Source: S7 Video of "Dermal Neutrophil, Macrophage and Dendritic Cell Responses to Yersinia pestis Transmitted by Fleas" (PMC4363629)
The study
The authors let infected or uninfected rat fleas (Xenopsylla cheopis) feed on the ears of mice, then film the skin of the living, anaesthetised animals by confocal microscopy to follow host cells and bacteria at the bite site.

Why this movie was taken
It is a close view (digitally zoomed 6x) of bacteria at a bite site in the ear dermis of a LysM-eGFP mouse. Five fleas blocked with Y. pestis had been on the ear for 50 min; filming began about 15 min after feeding. The bacteria are an attenuated strain (KIM6+, lacking the virulence plasmid) expressing mCherry (red). Green is eGFP: the paper takes bright cells as neutrophils and dim cells as macrophages. Hair and hair follicles can also give red autofluorescence. Z stacks were collected every 2 min for about 4 h with a 20x objective; the clock (days, h:min:s) is printed at lower left. An arrowhead added by the authors points out bacteria at some time points. Single panel, no scale bar in the frames shown.

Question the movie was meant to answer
Which host cells, dim or bright, if any, associate with the bacteria, and do the bacteria change position over time?

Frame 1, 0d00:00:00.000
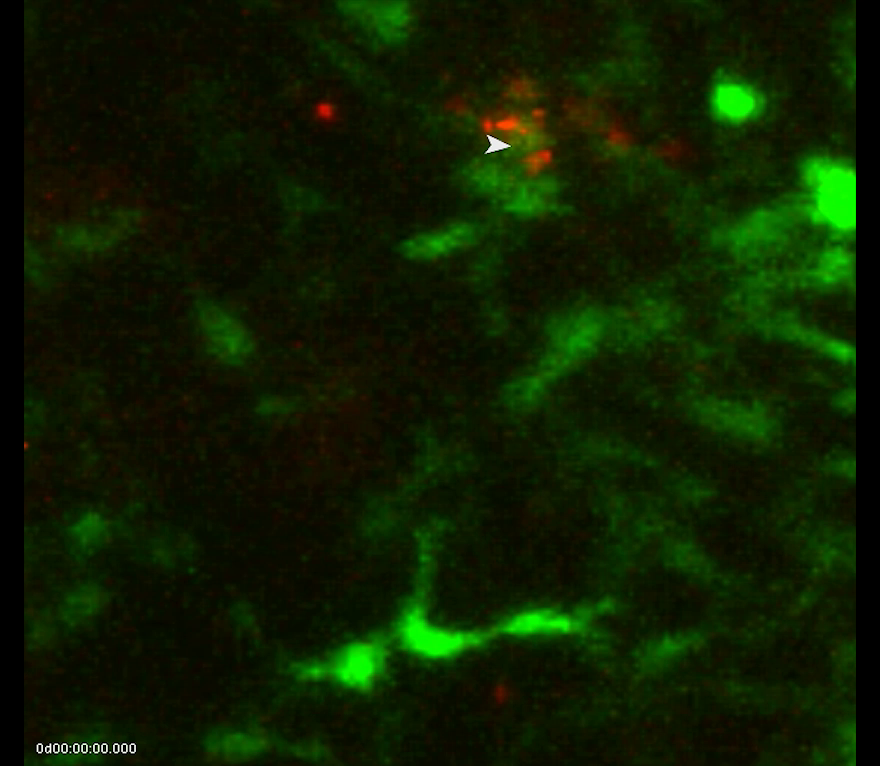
A blocked flea cannot swallow past the bacterial plug in its foregut, so it regurgitates *Y. pestis* into the dermis as it probes. That dermis already holds resident macrophages, and the bite itself can summon neutrophils from the blood. *Y. pestis* is non-motile, so any displacement should be passive or the work of a host cell carrying it. KIM6+ cannot make the plasmid-encoded anti-phagocytic Yops, but even virulent bacteria arrive from the flea without them and need 3-5 h at body temperature to produce them; flea-derived KIM6+ also resists macrophage uptake better than cultured bacteria (PMC2829055). Uptake in the first hours may therefore be slow, and losing the plasmid should matter little at first. The movie asks which phagocyte makes contact and whether the bacteria then move.

About 15 minutes after feeding, mCherry bacteria lie as a loose cluster of small foci, with fainter signal trailing to one side, suggesting a scattered deposit. Dim eGFP cells, probably macrophages, border the cluster, and weak eGFP overlaps it at the arrowhead. This suggests early association, but stacked depths could mimic contact, and uptake cannot be judged. The rounded bright cells, probably neutrophils, stand apart from the cluster, so no bright cell is clearly engaged yet. The bright branched structure far from the bacteria is harder to assign: it may be stretched neutrophils or strongly expressing macrophages. The isolated mCherry-channel spots could be single bacteria or hair autofluorescence.

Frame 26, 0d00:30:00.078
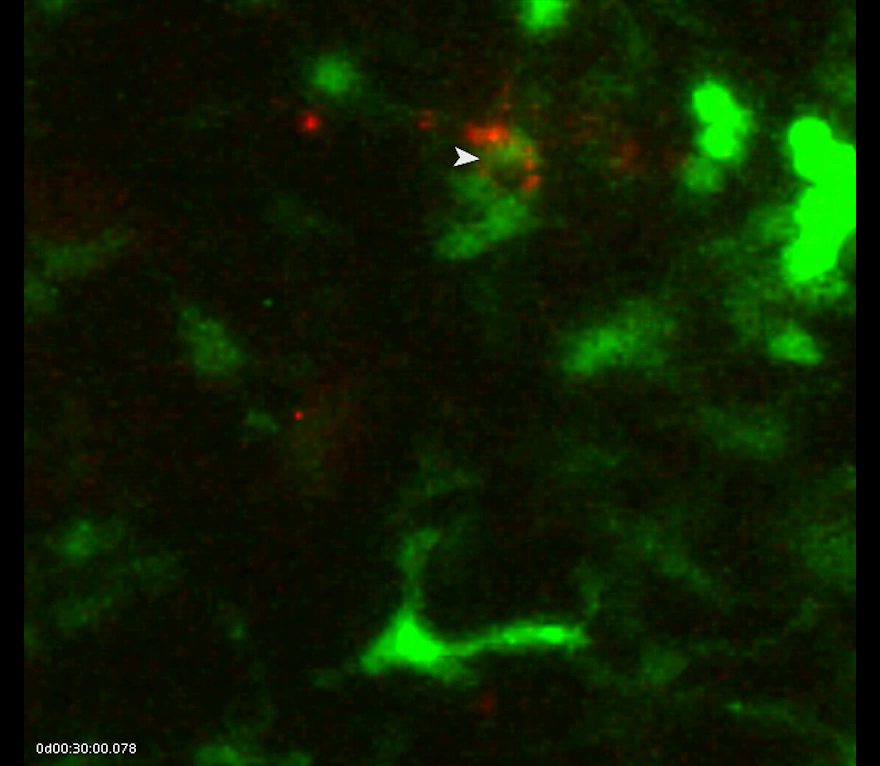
Neutrophils are now gathering beside the bite deposit, but not on its main bacterial cluster. The bright eGFP mass enlarges clearly from about 15 min, and a second group forms near the faint trailing mCherry signal. One bright cell shows up at 15 min and is gone by 20 min, as expected of a fast-crawling neutrophil. Recruitment is probably driven by tissue damage, flea saliva, bacterial products and relay signals such as LTB4 from the first arrivals; the frames cannot separate these.

The clustered bacteria stay put apart from a small shift shared with neighbouring cells, so no carriage is evident. Their foci now form an arc around a dim eGFP patch, and a dim cell beneath has drawn closer. This strengthens the case for macrophage association, but the bacteria could be on, inside or above that cell.

The branched bright structure slowly retracts one lobe yet remains anchored, which favours a resident macrophage over migrating neutrophils.

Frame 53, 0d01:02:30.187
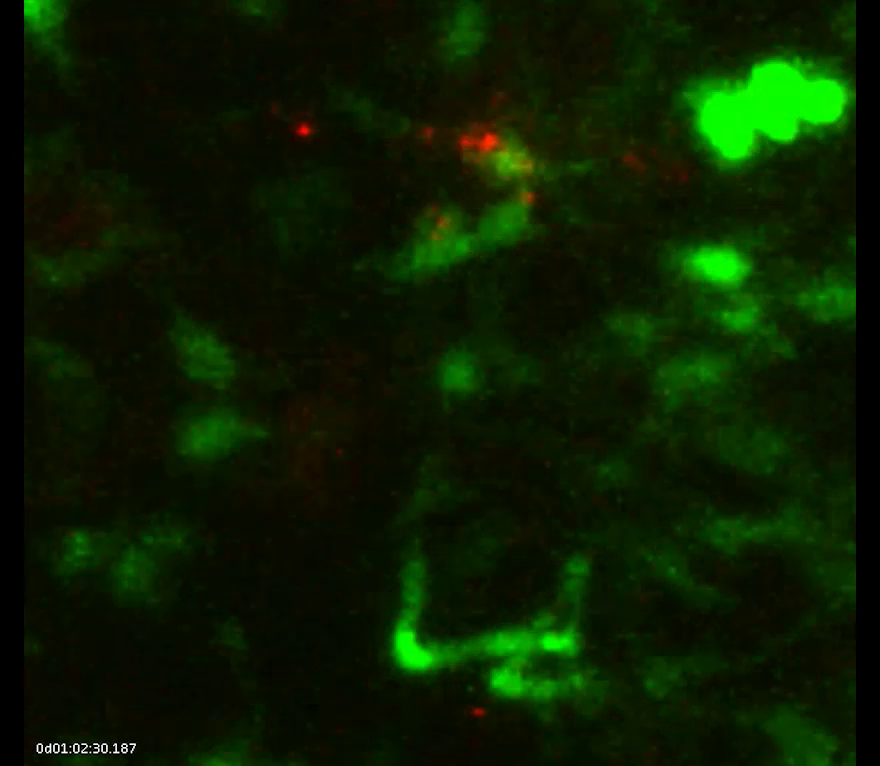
A dim eGFP cell now appears to be carrying some of the bacteria away from the deposit, which fits uptake by a macrophage. From about 42 min an mCherry focus lies on the edge of the dim cell beneath the cluster. It then shifts steadily away as that cell narrows and stretches in the same direction, while the main cluster stays nearly in place. Tissue drift would have moved both groups together. Because *Y. pestis* cannot swim, cell-driven transport is the best explanation, although bacteria stuck to the surface would travel just like ingested ones.

Contact does not always lead to carriage. Another dim cell slides over the isolated mCherry spot around 0:42-0:47 and then leaves it bare in the same place, so that spot was probably at another depth, held in the matrix, or not a bacterium.

Neutrophils regroup without engaging these bacteria. Their large mass breaks up and partly re-forms beside the faint trailing mCherry signal, while single bright cells appear and vanish, presumably crawling through or changing depth. Their attractant is probably not the main cluster alone.

The branched structure's lower lobe has slid along and separated from its corner, so my single-macrophage reading is weaker; it may be two or more cells.

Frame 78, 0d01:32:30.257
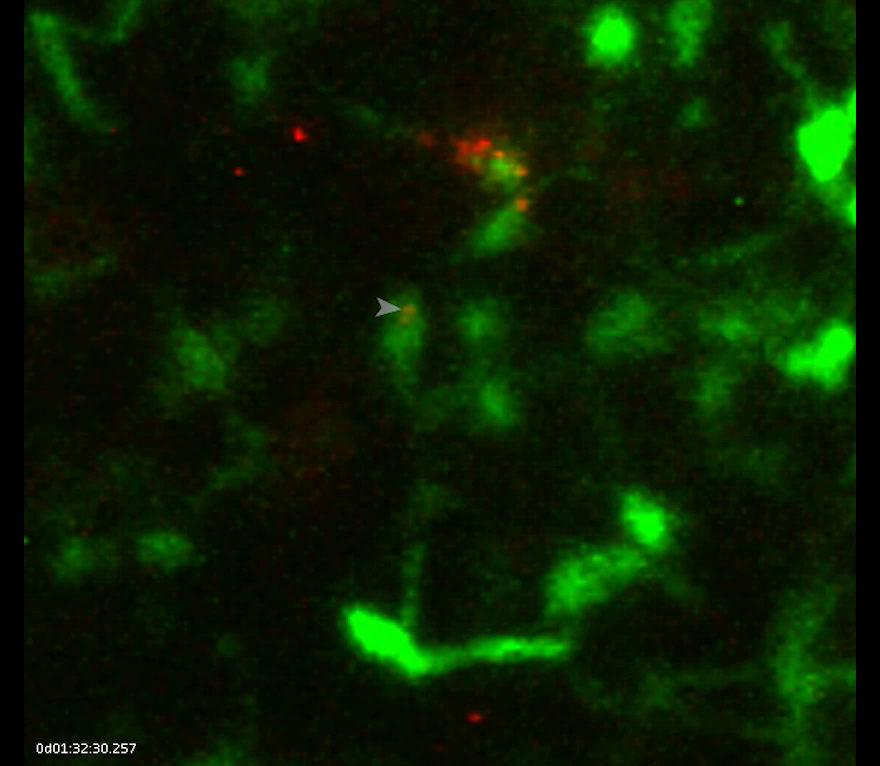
The dim eGFP cell has now separated from the deposit and is taking mCherry signal with it, which strengthens the case for cell-borne transport. The gap opens by about 1:12, and the signal then stays at the cell's rear while the main cluster holds its place. The previously stretched cell was therefore probably two touching cells, since one remains under the cluster with bacteria at its edge. The slow, persistent crawl suits a macrophage, although a monocyte could look similar. Cargo riding at the rear could be in a phagosome or stuck to the surface.

Neutrophils keep dispersing and regrouping. A bright cell appears beside the carrier around 1:22, yet the bacteria stay with the dim cell, so no handover is evident.

The branched structure loses its lower lobe, a cell separates from its right arm, and a bright body appears at its corner by 1:32. This favours several cells, perhaps neutrophils, using a fixed path such as a capillary, over my single resident macrophage.

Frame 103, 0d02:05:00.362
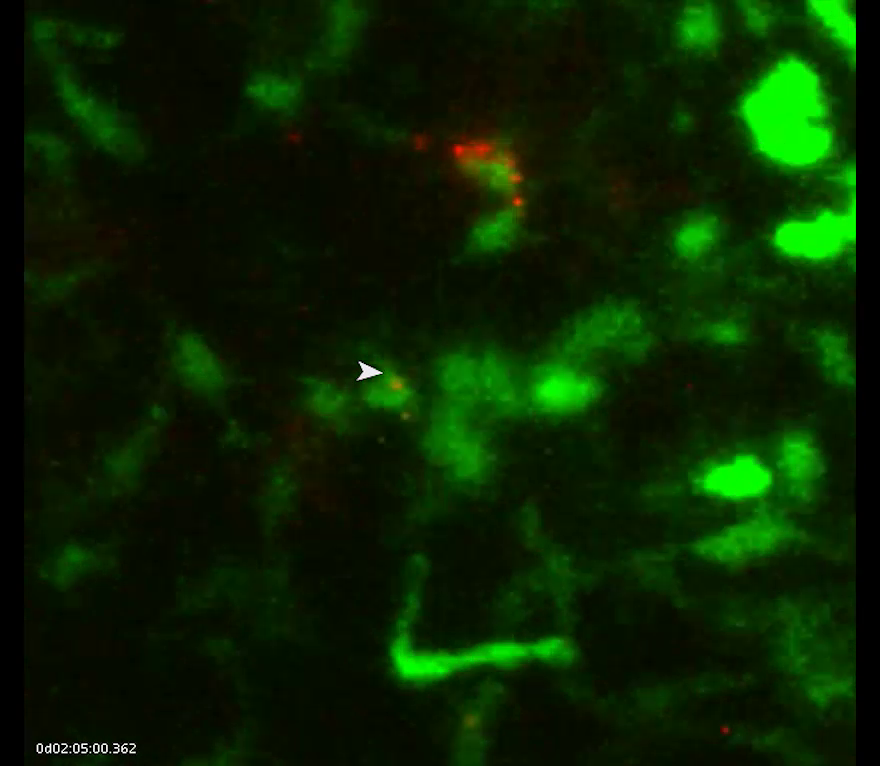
The macrophage-like carrier has stopped travelling but has not visibly given up its cargo. The mCherry focus and its dim cell move away from the deposit until about 1:50, then stay nearly in place while the elongated cell becomes compact. It may be pausing to probe its surroundings or process its cargo. A neutrophil presses against its rear end, right at the focus, around 1:45 and is gone by 1:50, yet the mCherry stays with the dim cell, so contact alone does not trigger handover. By 2:05 a second, fainter focus lies at the carrier's edge, perhaps part of the load separating or a bacterium coming into focus.

The main deposit stays put, its foci still outlining the dim cells beneath, so transport involves only a small fraction of the bacteria. Outlying signal lasts less well: the trailing haze has faded to about a quarter of its starting strength, and the isolated spot loses most of its brightness between about 1:55 and 2:05 while an eGFP cell sits beside it but not visibly on it. A depth change, bleaching or loss of those bacteria could each explain this.

Neutrophils spread toward the deposit as separate rounded cells around 1:42, gather into clumps by 1:50, then condense again farther away without contacting it.

The bright body at the corner of the branched structure is gone by 1:37, but the angled form stays fixed. A long-lived cell or stalled cells along a capillary, with mobile cells passing, now fits better than traffic alone.

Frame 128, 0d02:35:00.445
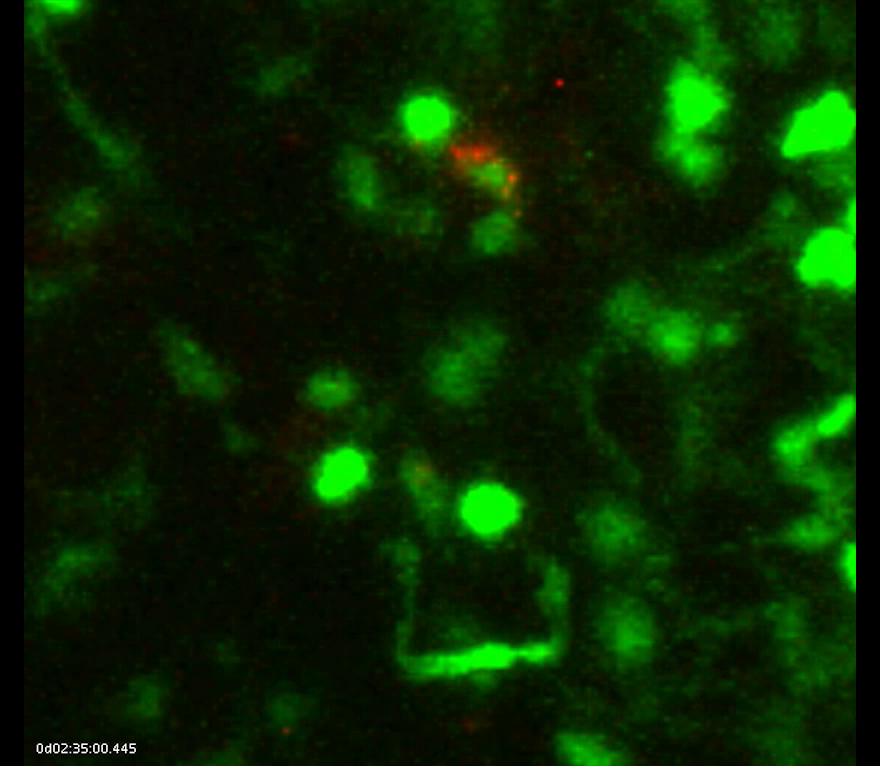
Neutrophils now begin visiting the main deposit. One bright cell approaches at 2:20 and already overlaps the edge of the main foci at 2:22, backs off by 2:25, then closes in again from 2:32 and abuts the bacteria at 2:35, overlapping a small outlying focus. If it is the same cell, this is repeated local probing rather than one arrival. The foci keep their place around the dim cells and their total mCherry hardly changes, so the first touch did not visibly remove bacteria and uptake is not shown.

The carrier had only paused, so "stopped travelling" was too strong: from about 2:12-2:15 the dim, macrophage-like cell again moves away from the deposit, elongating, with mCherry still toward its rear. That signal weakens and its second focus is no longer distinct. Because the main deposit holds its signal, general bleaching is a poor explanation; a depth change or phagosomal degradation remains possible.

Other neutrophil groups split and re-form, and two bright cells flank the carrier without visibly taking its cargo.

The branched structure's right arm brightens again while bright cells come and go beside its fixed outline, which still fits a vessel-like path with both stalled and mobile cells.

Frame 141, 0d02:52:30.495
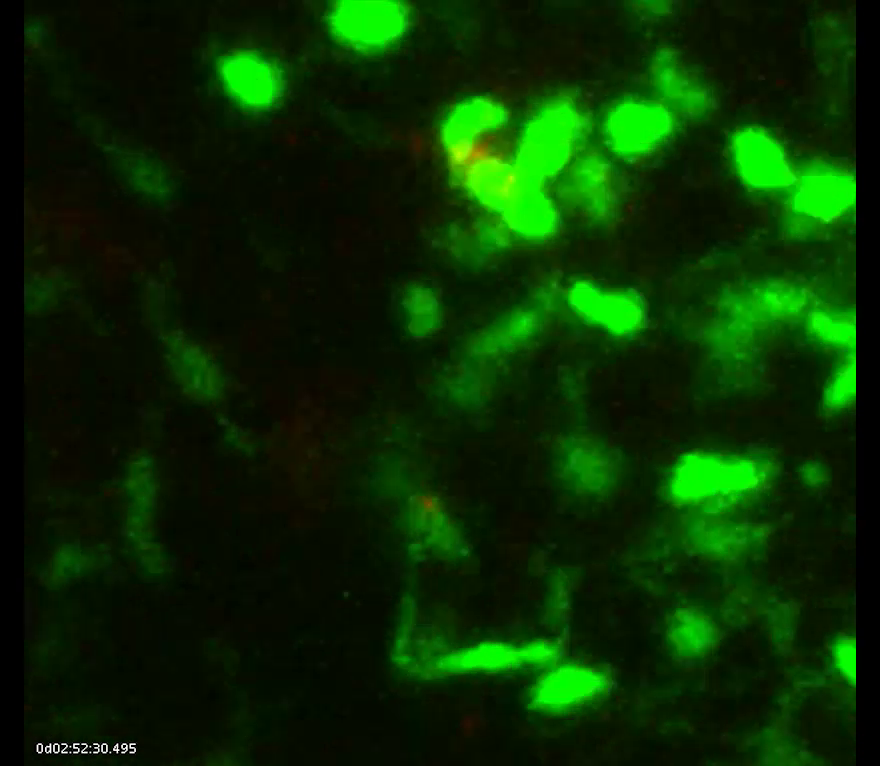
Neutrophils have now converged on the main deposit: after some twenty minutes of single visits, bright cells cover the bacteria abruptly. The visitor stays at the edge, overlaps the main foci at 2:42, then backs off by 2:45 and leaves them in place, so that contact again looks exploratory. Meanwhile a less bright cell presses on the opposite flank from 2:40. By 2:47 three bright cells ring the deposit, by 2:50 others curve round and over it, and by 2:52 several form a continuous group with mCherry overlapping eGFP. This resembles the swarming seen in other infected or damaged tissues, where early arrivals relay signals such as LTB4. That relay is probable here but not shown. Uptake is still unproven, because stacked depths can overlap and bright eGFP may mask mCherry.

The dim carrier creeps farther from the deposit, reaching the branched structure's left arm. Neutrophils press close to it between 2:37 and 2:45, one lying right over its focus at 2:42, yet the mCherry stays with the dim cell after they leave. That argues against handover, and the still-distinct focus weakens my suggestion of degradation.

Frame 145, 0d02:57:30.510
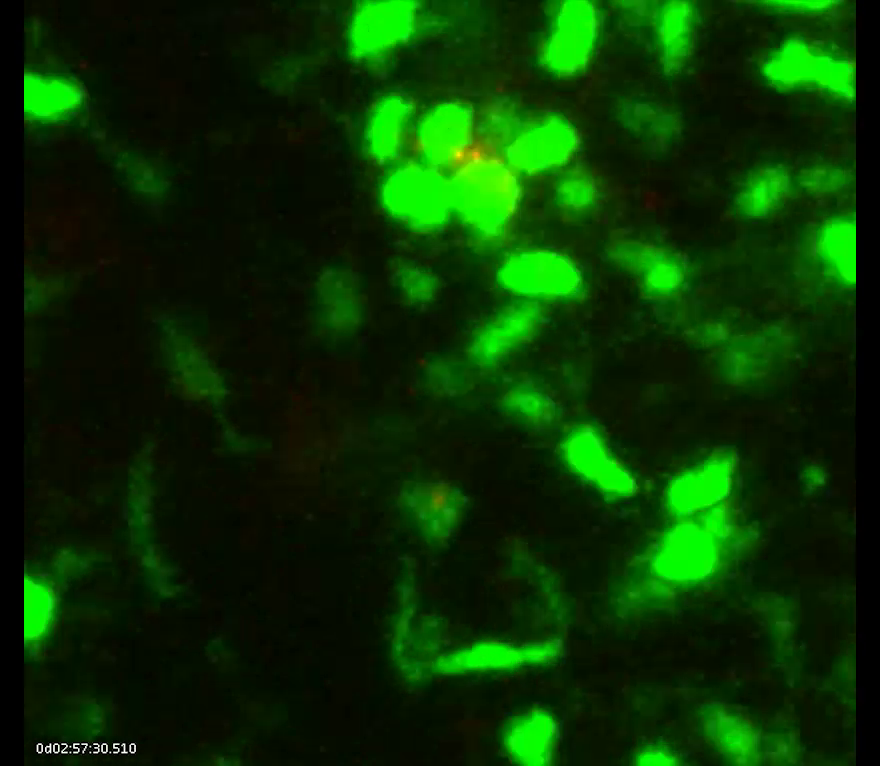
Neutrophils keep swarming at the main deposit, but individual cells rearrange quickly while the bacteria stay put. At 2:55 one bright cell overlaps strong mCherry and a compact clump sits just to its side, toward the other neutrophils; by 2:57 that clump is gone and four or five rounded cells ring the foci, one with mCherry overlapping its eGFP. More bright cells now lie around the site, including a loose line reaching toward the carrier, so recruitment is probably still under way. The overlap stays where the bacteria already were, so it shows close association rather than bacteria being carried off. Uptake is possible but unproven, and the bright cells hide whether the dim macrophages still hold their share.

The dim carrier draws back from the branched structure's arm and rounds up, with its mCherry focus now well inside its outline rather than at the rear. That fits internal cargo better than a trailing surface load, though a bacterium lying above the cell would look similar.

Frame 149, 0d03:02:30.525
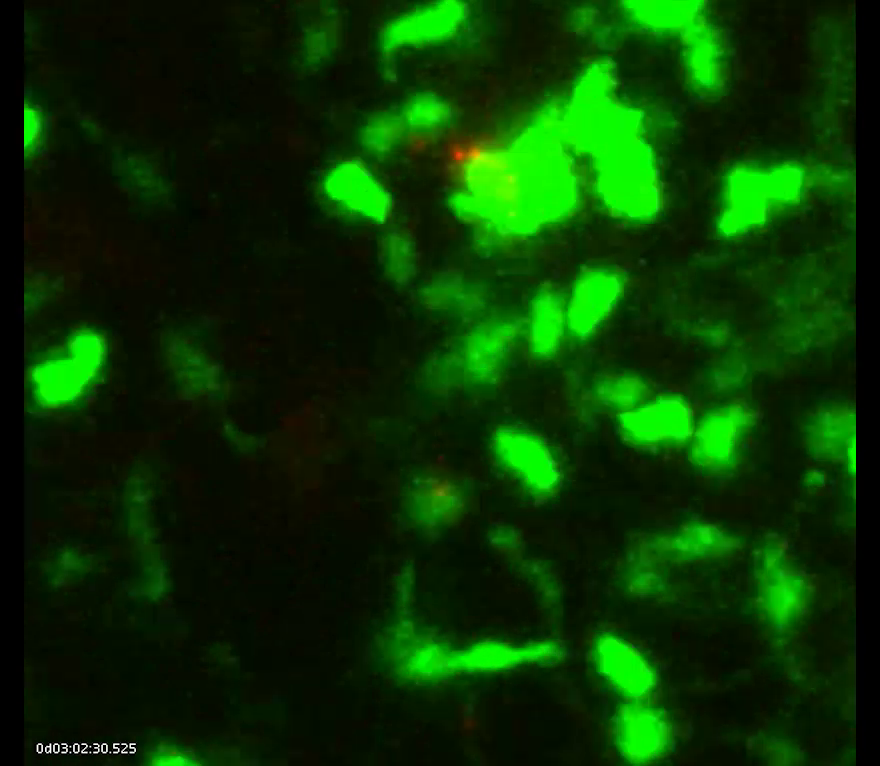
Neutrophils now pack onto one side of the deposit: by 3:00 the ring loosens into larger bright bodies, and by 3:02 these merge into a nearly continuous mass on the side facing the other recruited cells. Such close packing fits a developing swarm, with attractants probably relayed between neighbours.

The deposit itself does not move. Two mCherry foci are left exposed at the edge of the mass as bright cells nearby leave or dim, so not all of these bacteria are held by neutrophils. Beside them, one rounded body keeps a diffuse mCherry-eGFP overlap at almost the same spot while its neighbours rearrange. That persistence hints at a cell settled on its bacteria, perhaps after uptake, but a neutrophil passing over bacteria held by a dim macrophage would look the same.

The carrier stays rounded and nearly stationary with its weak focus, and a bright cell stops short of it. The branched structure's corner brightens again, in keeping with mobile cells joining a fixed path.

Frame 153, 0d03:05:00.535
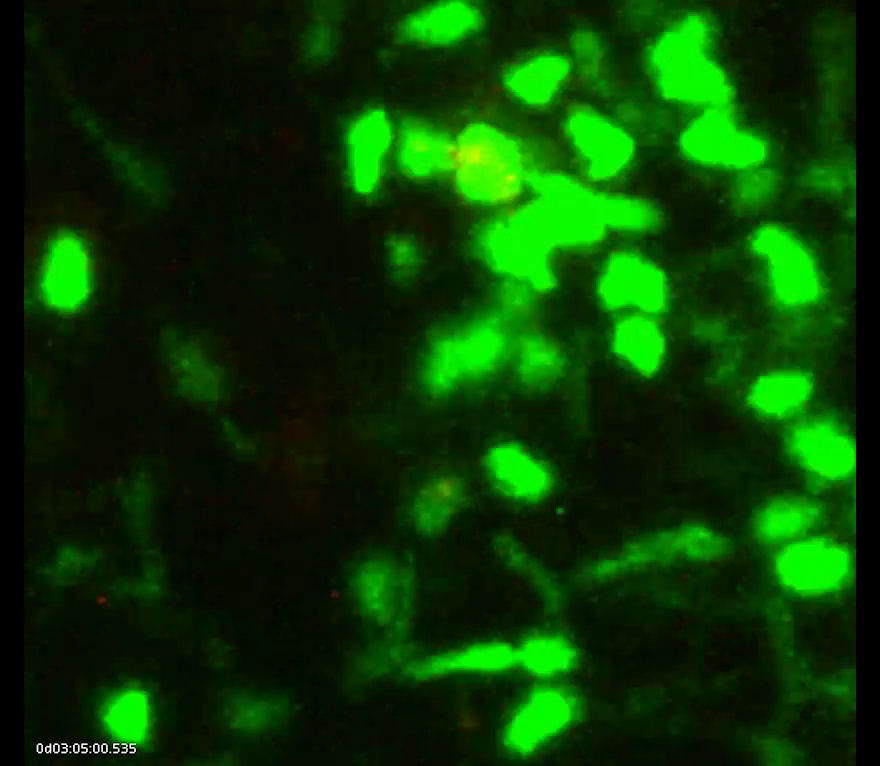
The tight neutrophil mass at the deposit has broken up within one time step, and a single rounded bright cell remains with mCherry foci scattered across its outline. The persistent overlap seen at 3:02 therefore looks more like one cell settled on its bacteria, and uptake is more plausible. Its overlap could still come from bacteria on its surface or in a macrophage above or below. The two foci left exposed earlier now lie at or under this cell's edge, and a dimmer neighbour also overlaps weak mCherry, so that exposure was short-lived.

The bacteria have barely moved, so the cells have rearranged around them. The other neutrophils form a smaller clump beside the settled cell or stand apart as separate bodies, which suggests a dynamic cluster rather than a stable, sealed swarm.

The dim carrier shifts little and keeps its focus with a neutrophil close by. The branched structure's corner dims as brightness builds at the opposite end of its base, consistent with cells moving along a fixed path.

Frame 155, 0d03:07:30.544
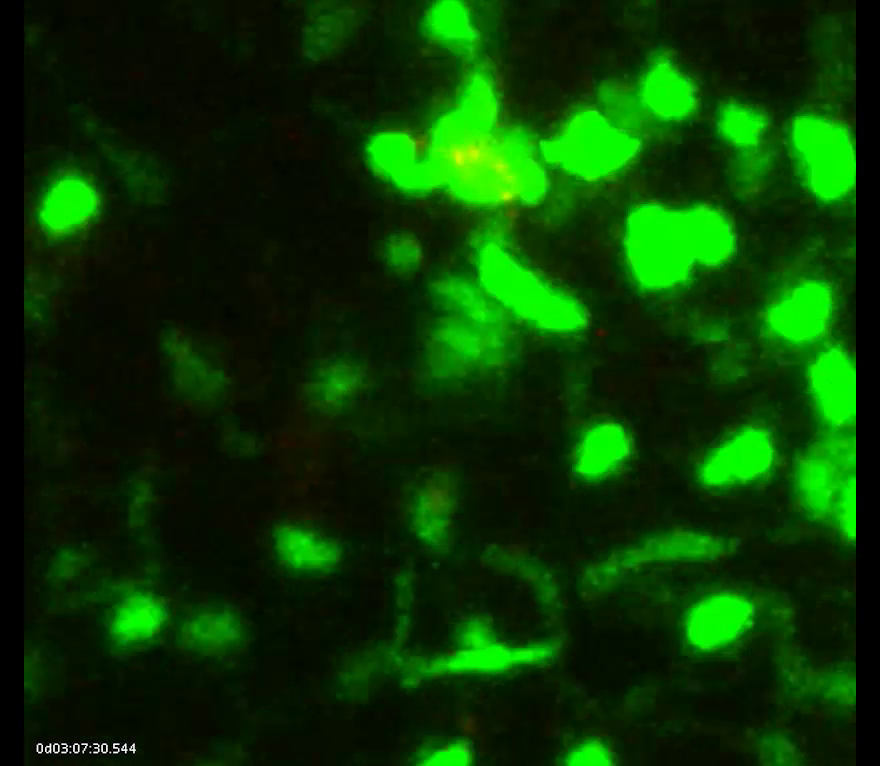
Neutrophils regather directly over the deposit while the neighbouring clump disperses, so the swarm's focus shifts within one time step. By 3:07 bright cells abut or merge around the mCherry foci, one sending an extension away from the deposit. The former clump is replaced by separate bodies, including an elongated cell and a two-lobed pair. Locally changing attractant signals could drive this turnover, but the frames do not show them.

The foci keep nearly the same spacing and place while the rounded cell's outline is lost among its neighbours. My single settled neutrophil is therefore less certain: the bacteria may be held by stationary dim macrophages, fixed in the matrix, or inside a neutrophil that has stayed put. One focus lies exposed between bright cells.

The carrier elongates slightly, with its mCherry now very faint; the neutrophil beside it has left without clear transfer. At the branched structure, bright bodies leave the base's end and a dim one leaves its left arm, exposing thin arms that favour a vessel-like path.

